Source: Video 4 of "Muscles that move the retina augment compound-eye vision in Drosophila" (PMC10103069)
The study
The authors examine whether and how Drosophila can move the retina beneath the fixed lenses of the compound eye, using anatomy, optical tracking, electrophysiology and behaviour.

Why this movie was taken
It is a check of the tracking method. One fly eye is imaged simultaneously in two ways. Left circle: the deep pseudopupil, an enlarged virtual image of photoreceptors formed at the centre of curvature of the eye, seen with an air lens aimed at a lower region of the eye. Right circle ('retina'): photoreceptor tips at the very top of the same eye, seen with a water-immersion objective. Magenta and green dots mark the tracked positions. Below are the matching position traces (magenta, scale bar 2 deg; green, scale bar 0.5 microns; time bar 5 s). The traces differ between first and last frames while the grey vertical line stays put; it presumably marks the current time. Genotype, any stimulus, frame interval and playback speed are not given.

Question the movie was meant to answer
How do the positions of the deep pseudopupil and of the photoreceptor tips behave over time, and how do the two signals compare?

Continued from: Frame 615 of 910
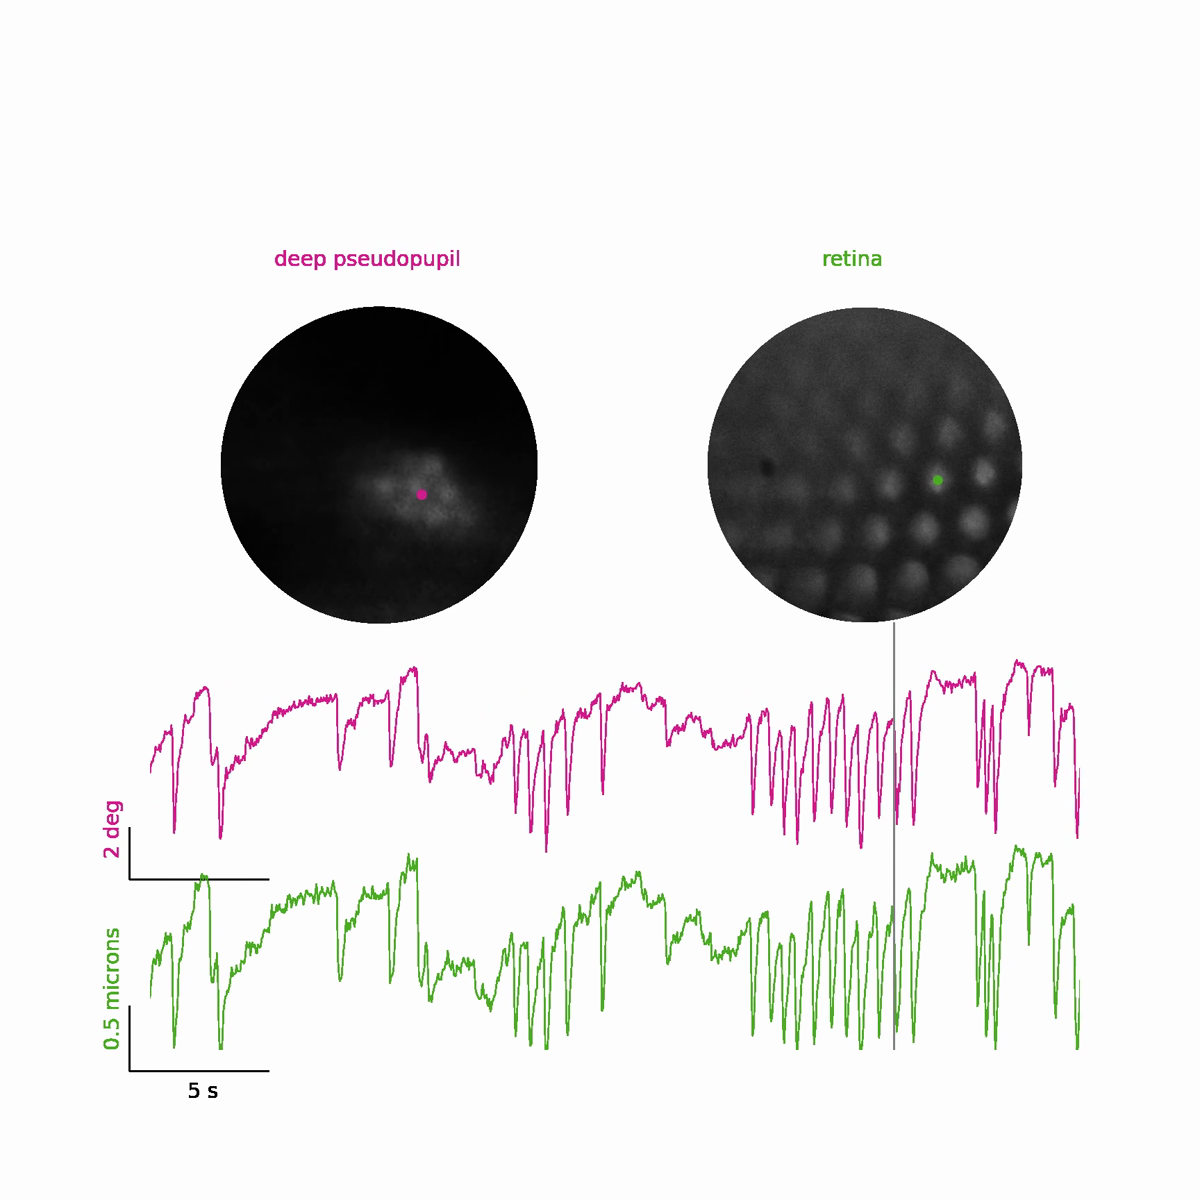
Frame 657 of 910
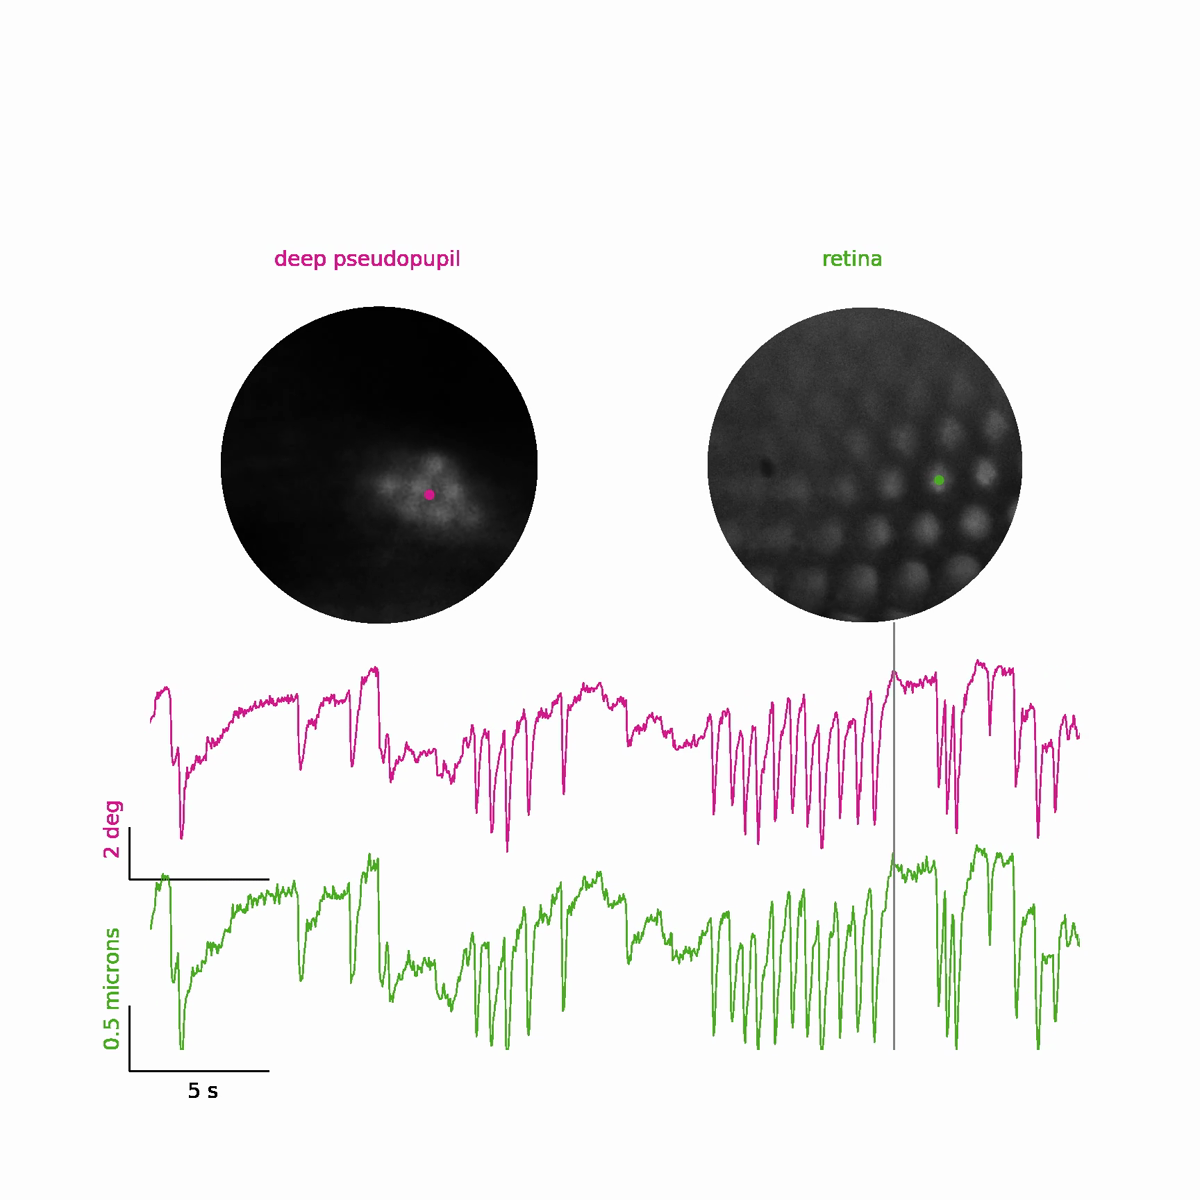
The retina made two more flicks and then recoiled further than after any flick in this burst, so tension toward the flicking side has probably fallen. The flicks measured about 4 and 5 degrees, with troughs still about 0.6 s apart. The rebound between them already regained the burst's earlier peak level, and the latest return covered nearly 6 degrees in about 0.65 s. The pseudopupil and tips have both moved past their previous recovered positions.

The downward shift in recovered position that I read as a tone change was therefore short-lived. The last return was fast at first and then slower, as if quick recoil were followed by release of sustained tone; a growing pull from an opposing muscle would look similar. It is too early to say that this burst has ended.

The tips moved about 0.95 and 1.17 microns in the flicks and 1.4 in the return, giving 4.1 to 4.4 degrees per micron, so the two eye regions stay matched even during this large recovery.

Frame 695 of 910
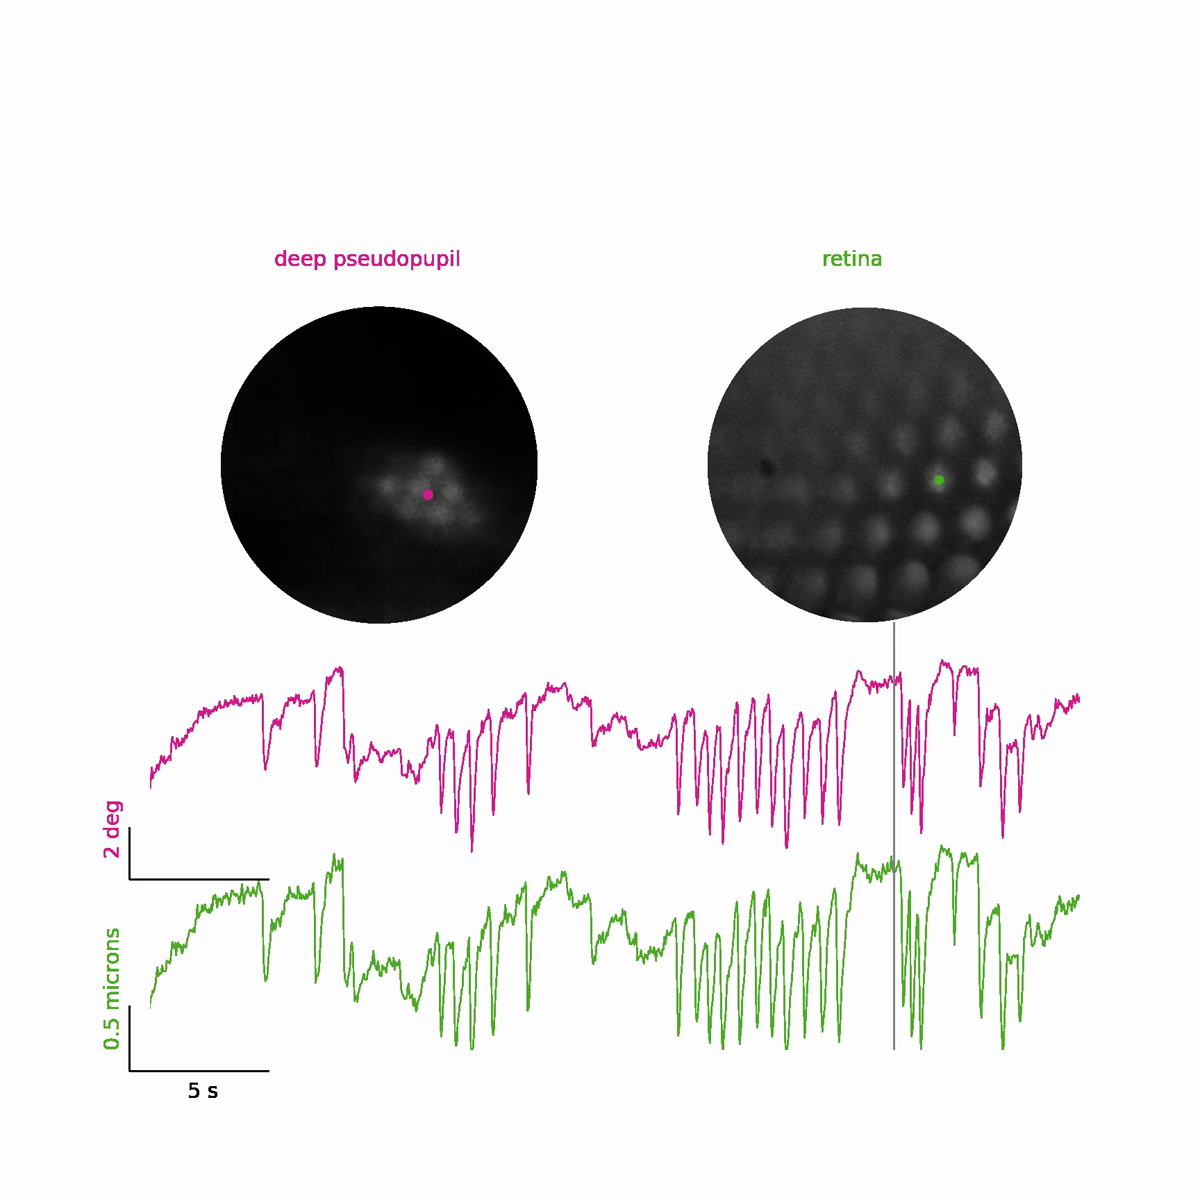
The retina stopped its rhythmic flicking and held a steady, strongly recovered position. After the large return it sagged only about half a degree within roughly 0.4 s, then stayed nearly flat. About 2 s have now passed since the last trough, more than three times the burst's usual interval, so the drive for quick flicks has at least paused.

The hold lies about 5.5 degrees beyond the last trough and past the burst's recovered peaks. Continuing viscoelastic creep should have carried the retina further the same way; the small reversal and plateau instead suggest a new balance of forces. The flicking muscle may have relaxed to low tone, or an opposing muscle may be holding the retina there; position alone cannot separate these.

Both eye regions share the sag and the hold. The tip trace fluctuates by about 0.1 micron, comparable to the sag itself, so this interval cannot test the conversion ratio, but neither signal drifts away from the other.

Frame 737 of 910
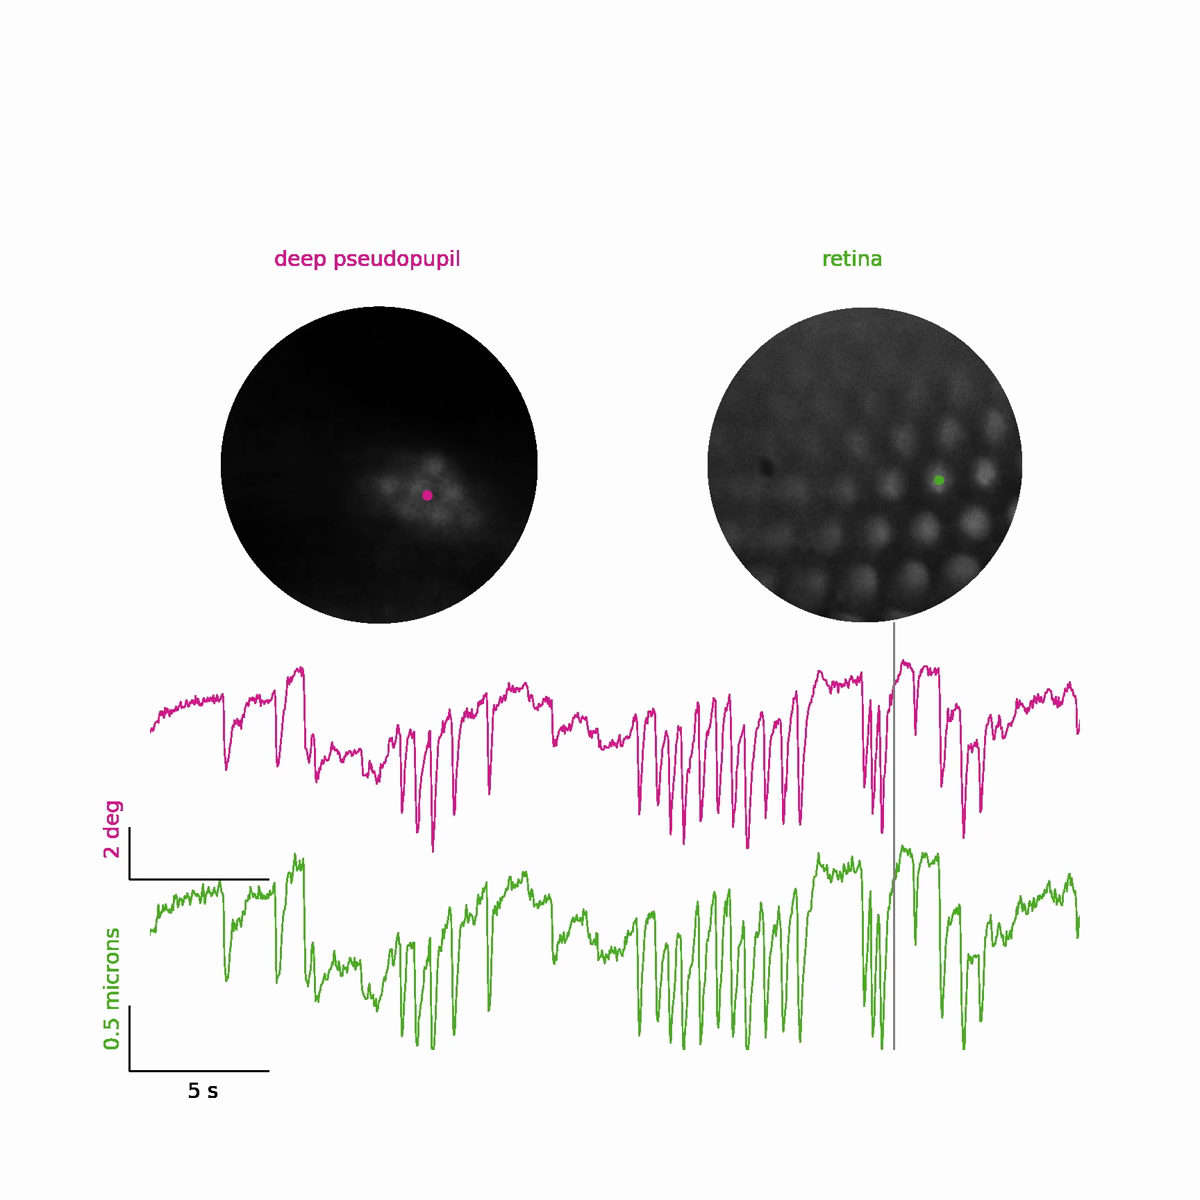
The retina has broken its hold with a compact triplet of quick flicks, so the earlier drive had only paused. About 2.3 s after the last burst's final trough, it flicked roughly 4.2, 4.3 and 4.8 degrees, with the pseudopupil clearly displaced in the usual direction, and is now back close to its held position.

The troughs came only about 0.3 to 0.35 s apart, roughly half the previous burst's interval, so the presumed muscle is not tied to one rhythm near two per second. Each trough was deeper than the one before, and the first two rebounds stopped about 1 degree short of the hold, whereas the last swung back over 5 degrees in about 0.4 s. Overlapping contractions with incomplete relaxation between them could explain both. The return almost to the hold suggests that the underlying balance of forces survived the triplet.

Timing and size both match in the two eye regions: the second trough lies about 1 degree deeper than the first in the pseudopupil and about 0.23 microns deeper at the tips, and the first two flicks give 3.8 to 3.9 degrees per micron. The third tip trough reaches the plot's limit.

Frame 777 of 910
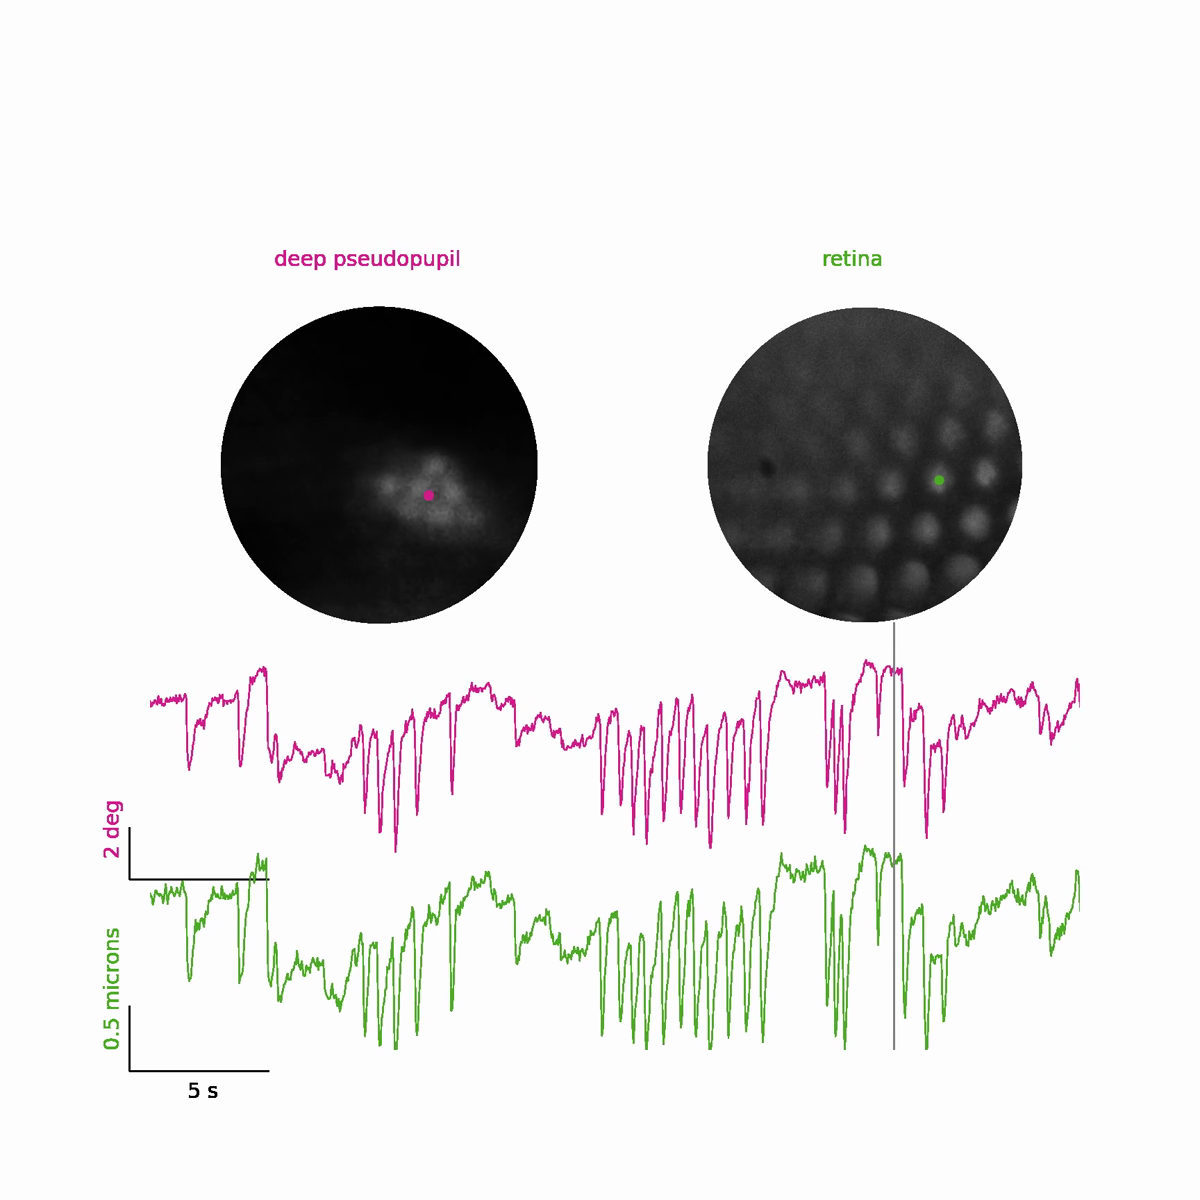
The retina settled slightly beyond its earlier hold, made one small flick and returned to the same place. After the triplet it climbed for about another 0.3 s to its most recovered position so far, then eased back about 0.3 degrees. The new plateau sits roughly 0.5 degrees past the old hold, so the balance of forces was nearly, but not exactly, preserved.

About 1.2 s after the triplet's last trough, the retina flicked just 2.6 degrees and regained its plateau within about 0.2 to 0.3 s. This flick began from an extreme position yet stopped well short of the burst troughs. The presumed muscle therefore does not drag the retina to a fixed endpoint; the movement is graded, probably by how strongly or briefly the muscle is activated. Full recovery without a new offset suggests that tone stayed steady.

The tips moved about 0.7 microns with the same timing, giving about 3.8 degrees per micron, as in the first two flicks of the triplet, so the two eye regions still agree.

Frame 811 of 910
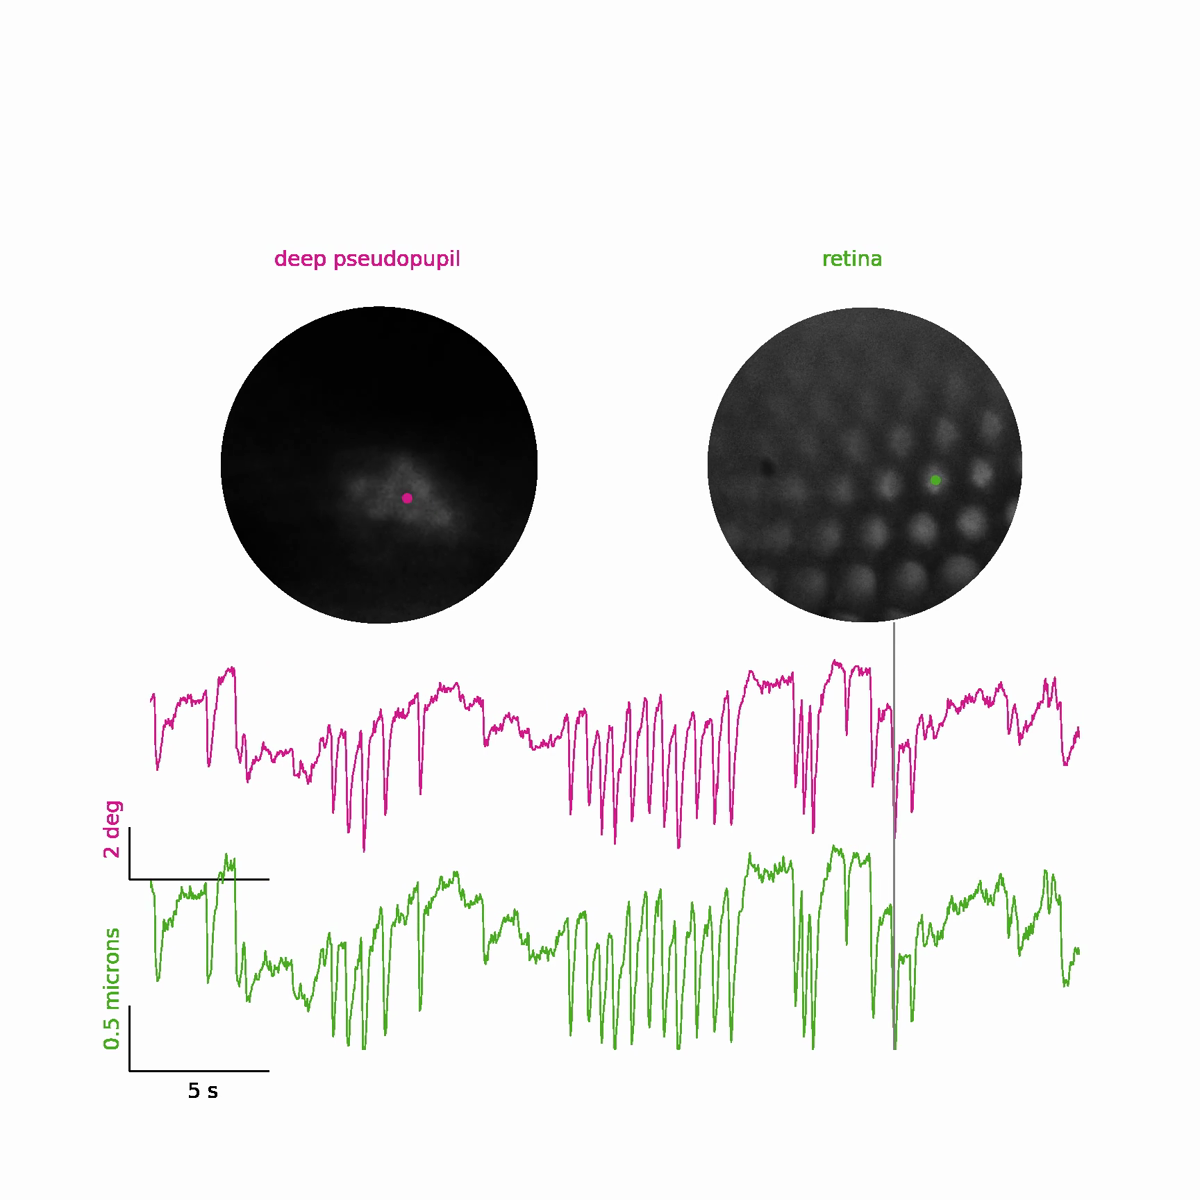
The retina has left its strongly recovered position through two flicks with an incomplete return between them, so resting tone has probably shifted as well as the quick drive resuming. It held its plateau for about another 0.2 s, flicked roughly 4.5 degrees, then rebounded only about 3 degrees. It stayed near that level for 0.3 to 0.4 s before a second flick of about 5 degrees, and now sits near the trough, with the pseudopupil clearly displaced and the tips shifted with it.

The pause about 1.4 degrees short of the old plateau suggests that the next contraction did not simply interrupt the rebound, as may have happened in the triplet. More likely, sustained tension rose in the flicking muscle or an opposing pull weakened; slow tissue creep could contribute.

The first flick moved the tips about 1.25 microns, and flick and rebound both give about 3.7 degrees per micron, slightly below the usual range. The second tip trough reaches the plot's limit, so there only timing can be compared, and it matches.

